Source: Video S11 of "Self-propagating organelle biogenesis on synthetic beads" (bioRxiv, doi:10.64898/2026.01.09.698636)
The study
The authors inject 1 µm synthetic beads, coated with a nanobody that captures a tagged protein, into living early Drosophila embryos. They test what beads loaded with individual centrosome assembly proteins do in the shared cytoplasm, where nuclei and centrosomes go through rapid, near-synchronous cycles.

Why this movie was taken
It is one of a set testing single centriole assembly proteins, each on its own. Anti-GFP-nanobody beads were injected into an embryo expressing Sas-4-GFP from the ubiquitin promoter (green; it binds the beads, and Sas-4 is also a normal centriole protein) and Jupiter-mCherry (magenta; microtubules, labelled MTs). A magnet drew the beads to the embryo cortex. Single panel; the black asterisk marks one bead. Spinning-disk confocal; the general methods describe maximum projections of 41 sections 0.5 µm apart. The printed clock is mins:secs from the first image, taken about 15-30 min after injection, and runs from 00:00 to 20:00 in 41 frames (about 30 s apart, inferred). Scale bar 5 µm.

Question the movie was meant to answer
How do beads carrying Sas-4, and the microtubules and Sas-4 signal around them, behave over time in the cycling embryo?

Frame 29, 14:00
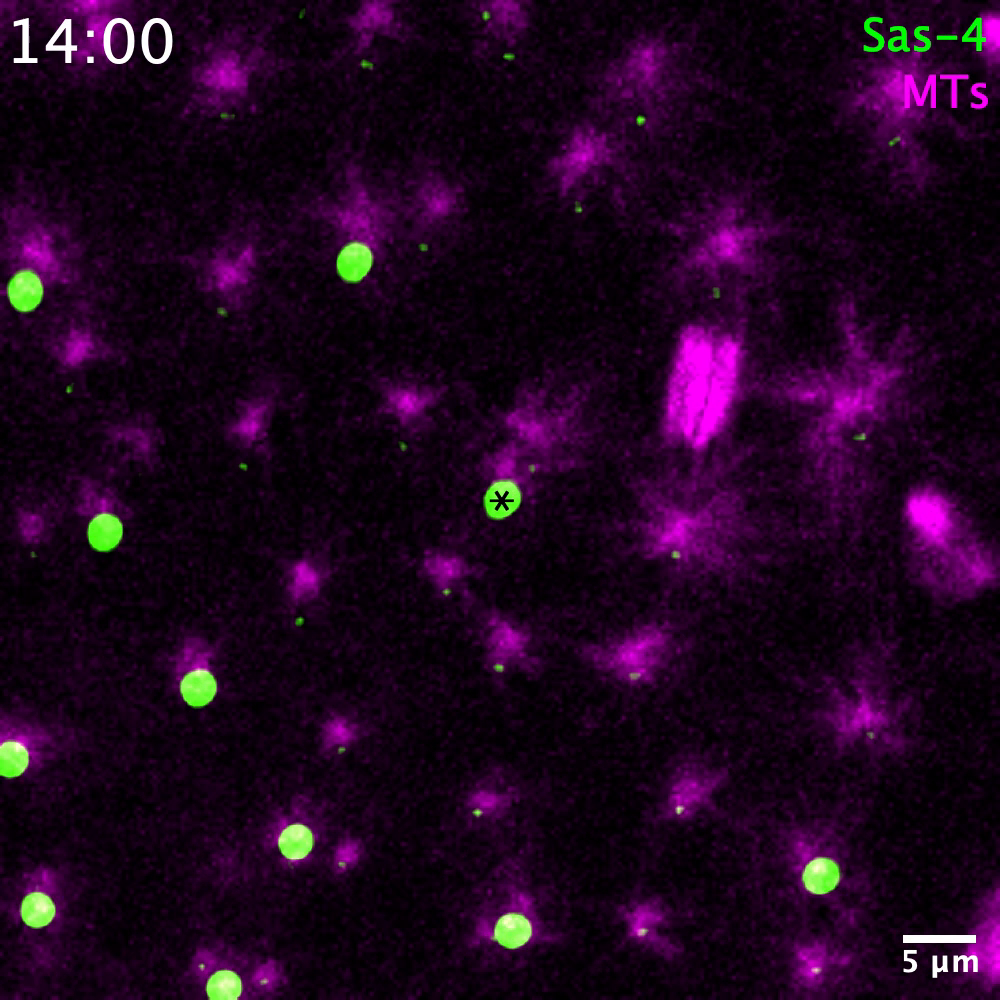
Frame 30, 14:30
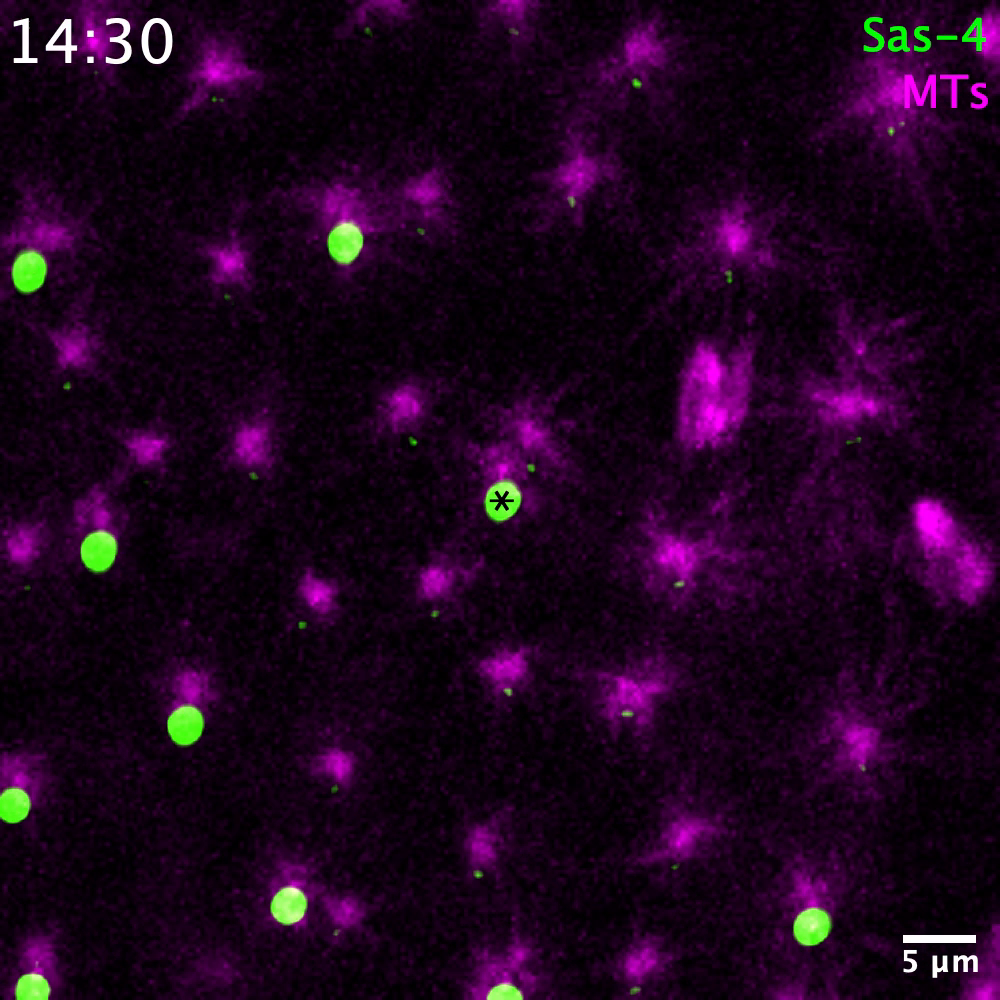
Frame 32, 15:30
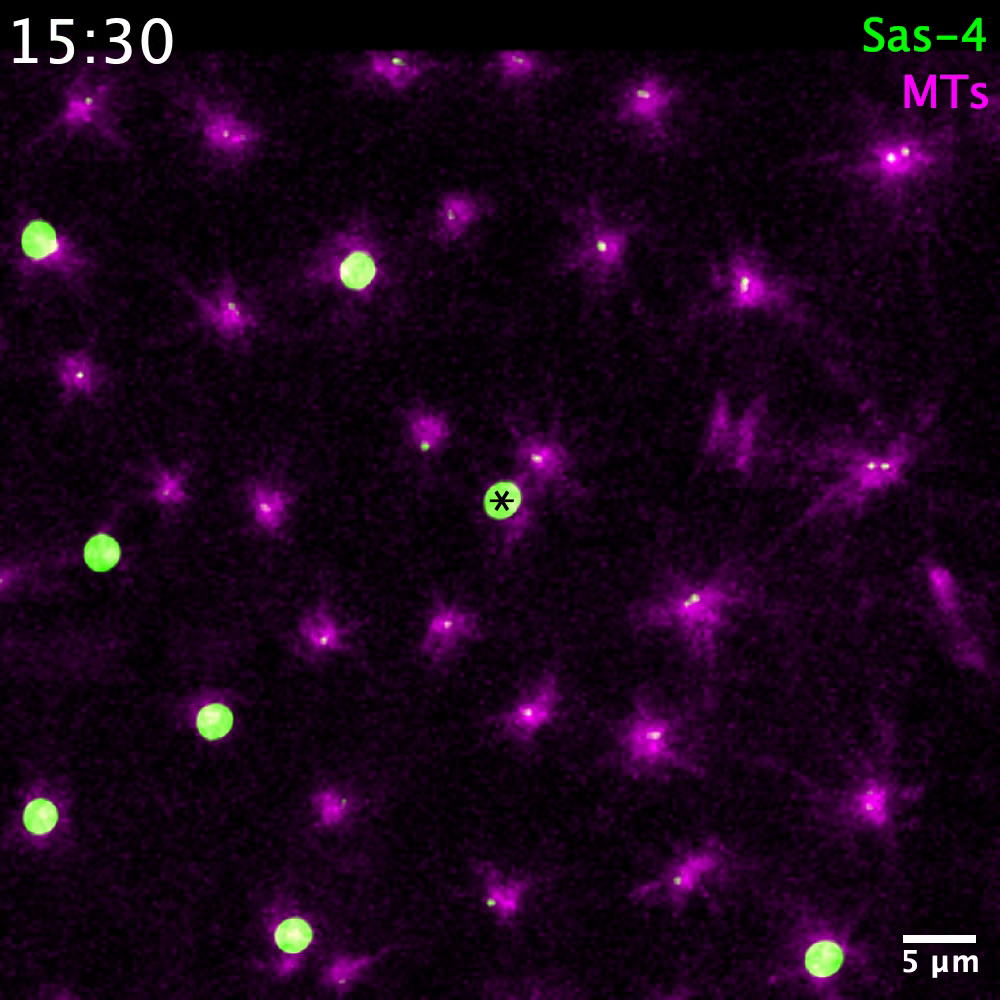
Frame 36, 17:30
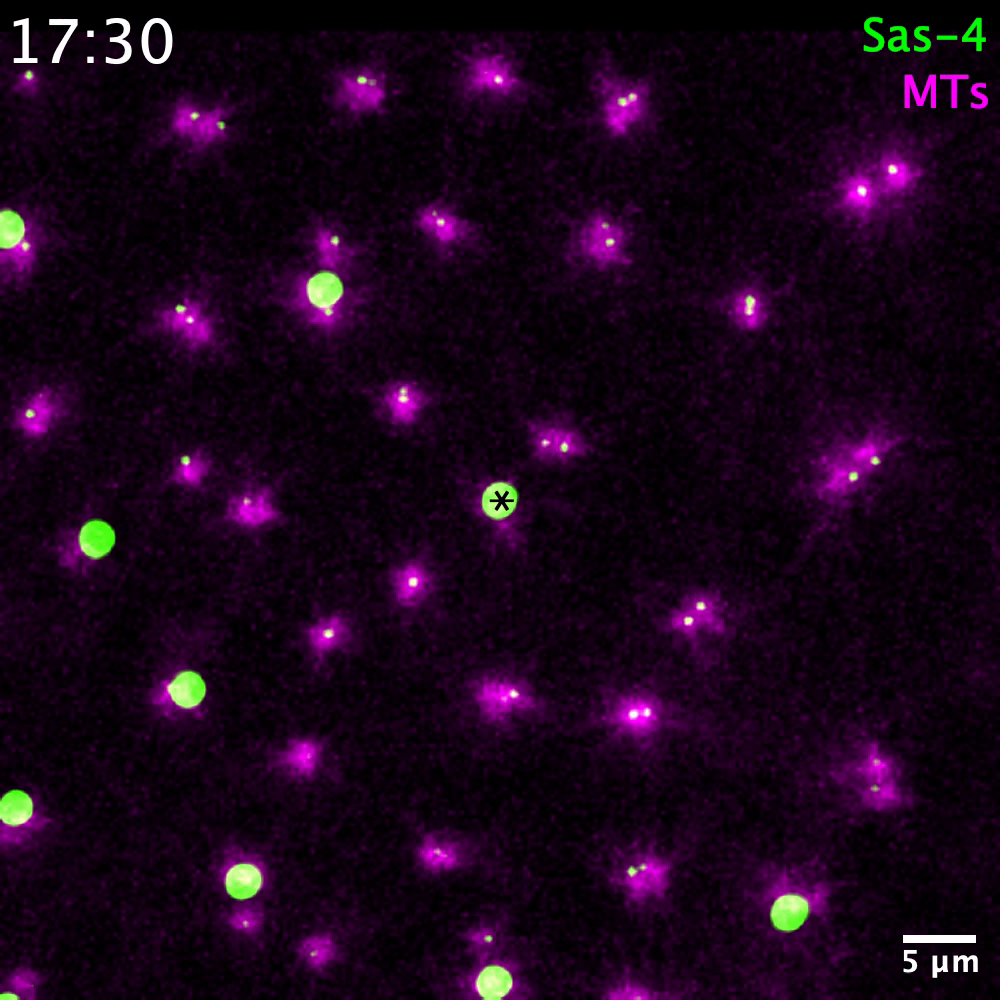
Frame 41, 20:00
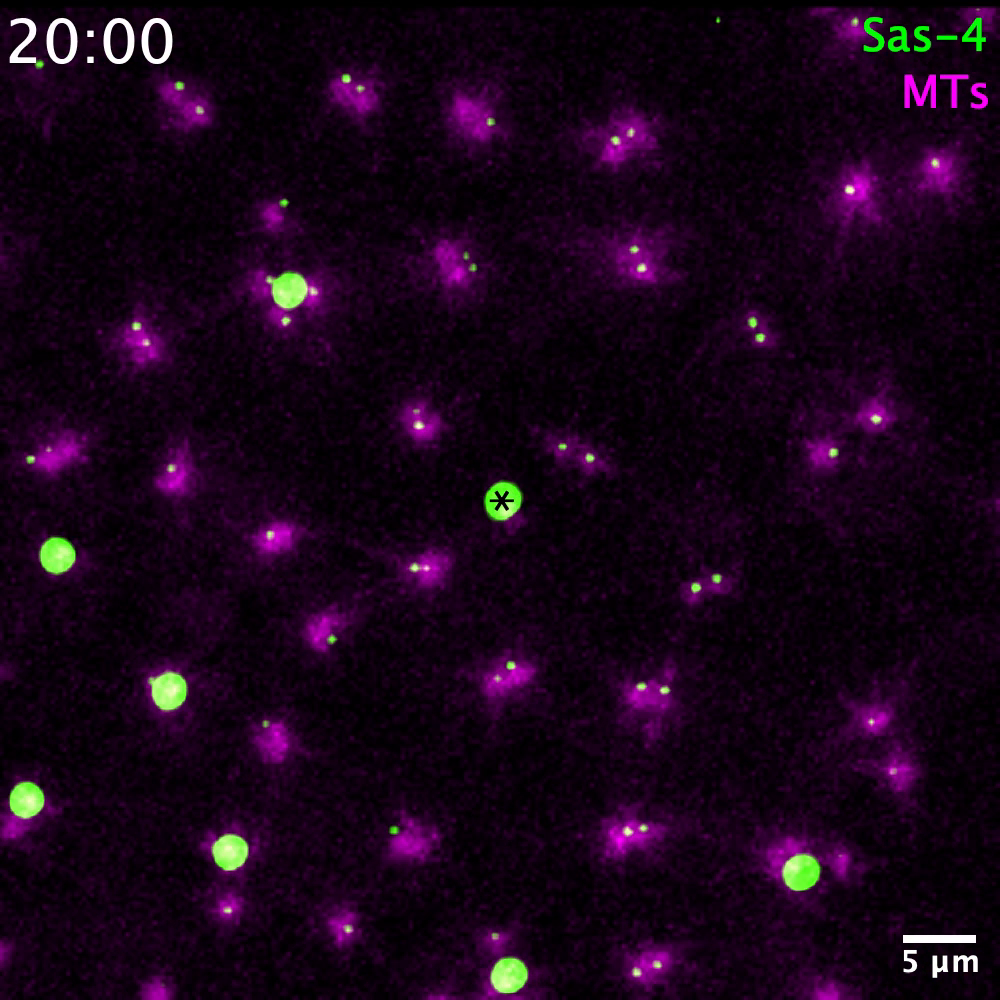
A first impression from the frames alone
Bead-derived satellites become pairs after the next mitotic exit. Seen: the nearest satellite elongates at 15:30, is two dots by 17:30 and widens to about 2 µm. A second goes from about 0.5 to 1 µm apart, and a third gains a fainter partner. This happens in the same window in which free centrosomes split. Inference: the satellites duplicate and disengage on the embryo's centriole clock, so they behave like functional centrioles rather than protein clumps. Confidence is lower for the third.

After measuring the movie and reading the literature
Bead-made Sas-4 particles split into pairs
In one embryo, three of four small particles shed by one Sas-4-coated bead stayed single through a mitosis and then became two dots in the same minutes as other centrosomes nearby, a behaviour the authors already show for other beads but do not spell out for Sas-4.

What cannot be tested comes first: this movie has one centriole marker and ends before a second round, so whether the particles are functional centrioles is not settled by it. The count is four particles from one bead in one embryo.

A Sas-4-coated bead in a syncytial fly embryo sheds four small Sas-4 dots with their own microtubule asters as the nuclei leave mitosis (05:00-06:30). Each stays a single spot through the next mitosis. After the following mitotic exit, three of four become pairs. The nearest elongates at 15:30, is two peaks 0.80 µm apart at 16:30 and 2.02 µm apart at 20:00. The second resolves at 17:00 (0.48 µm) and reaches about 1 µm. The third gains a faint partner at 18:00-18:30 and then stays at 0.6-0.8 µm, so it pairs without widening. The fourth, left out by the first reader, does not pair by 20:00. Partners emerge touching the parent spots and no dot is seen drifting in.

The timing follows the field. Close pairs number 0-1 in frames 20-29, 7 at 15:30 and 17 at 17:00, against about 3 expected from random placement. Two non-bead centrosomes resolve at 15:30-16:00 with near-equal halves; a third resolves at 17:00-17:30 with a faint partner, as late and unequal as the second bead particle. I therefore claim no delay or asymmetry special to bead-made particles. Some non-bead asters may themselves be earlier bead products.

The best explanation is canonical duplication: a daughter built in S phase, unresolved while engaged, released at mitotic exit. The one-to-two change and its synchrony are seen; daughter assembly, disengagement and its molecular cause are inferred. Clump fragmentation remains open mainly for the third particle. The first particle's aster fades as its pair widens, so full centrosome behaviour is not shown.

The behaviour repeats clearly in one of four other movies opened, Video S4, where the authors mark it. Ana2 and Asl movies were not lineage-traced.

The source paper makes the general point already. Fig 3B-D shows Sas-6/Ana2 bead particles duplicating in step with centrosomes; Fig S3 shows dim ones giving unequal pairs, duplicating late or never. The abstract extends this to particles from five bait proteins. For Sas-4 beads, Fig 4 and the movie legend report only microtubules and particle generation. Earlier work showed centriole-like structures after Sas-4 overexpression in eggs. What is left is one unremarked example with Sas-4 as bait: real, expected, and of low added interest.

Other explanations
(a) Another dot drifts in: about 0.03; partners appear touching the parent and no incoming dot is seen, at 30 s sampling. (b) P1's partner newly shed by the bead: about 0.03; P1 is about 3 µm from the bead, elongates in place, and the partner is not on the bead-facing line. P2 and P3 are too far from the bead. (c) Fragmentation of a protein clump: about 0.05 for P1/P2, about 0.2 for P3; synchrony argues against it, unequal dots and lack of widening for it. (d) Projection or motion ghost: about 0.01; pairs last 4-8 frames, although dots do sit 1-2 µm off their asters in some frames (channel or z offset). (e) Two particles shed together and superposed: about 0.03; unlikely for three in one window. A marker test separating (c) from duplication cannot be run on this movie.

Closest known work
Nearest: source preprint 10.64898/2026.01.09.698636 (opened): same assay and behaviour with Sas-6/Ana2 beads (Fig 3B, S3). Left as new: only that 3 of 4 particles from one Sas-4 bead do it too, which the abstract implies. PMC1885955 (opened): overexpressed DSas-4 gives de novo centriole-like structures in unfertilised eggs, without templated overduplication by DSas-4; no beads. PMC7328145 (opened): Sas-6/Ana2 particles that need Sas-4 and organise MTs but are said not to be centrioles. PMC4046630 (abstract only): Asl licenses daughter centrioles to duplicate for the first time.

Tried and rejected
Global-shift estimation failed, so particles were back-tracked by nearest neighbour and checked by eye; tracks of P1, P2 and P3 are unreliable before about f17 because edges of the asterisk are detected, so birth from the bead rests on viewing. The first pair count was contaminated by labels and bead edges and redone; the recount excludes dots within 30 px of a bead. Intensity ratios rejected as protein measures (saturation). My first report gave cent c as resolving at f38; that was a tracker gap, and it resolves at f35-36. A delay of CLiPs relative to endogenous centrosomes was considered and is not claimed. Non-bead asters may include CLiPs shed before the movie, so they are not a certain endogenous control.

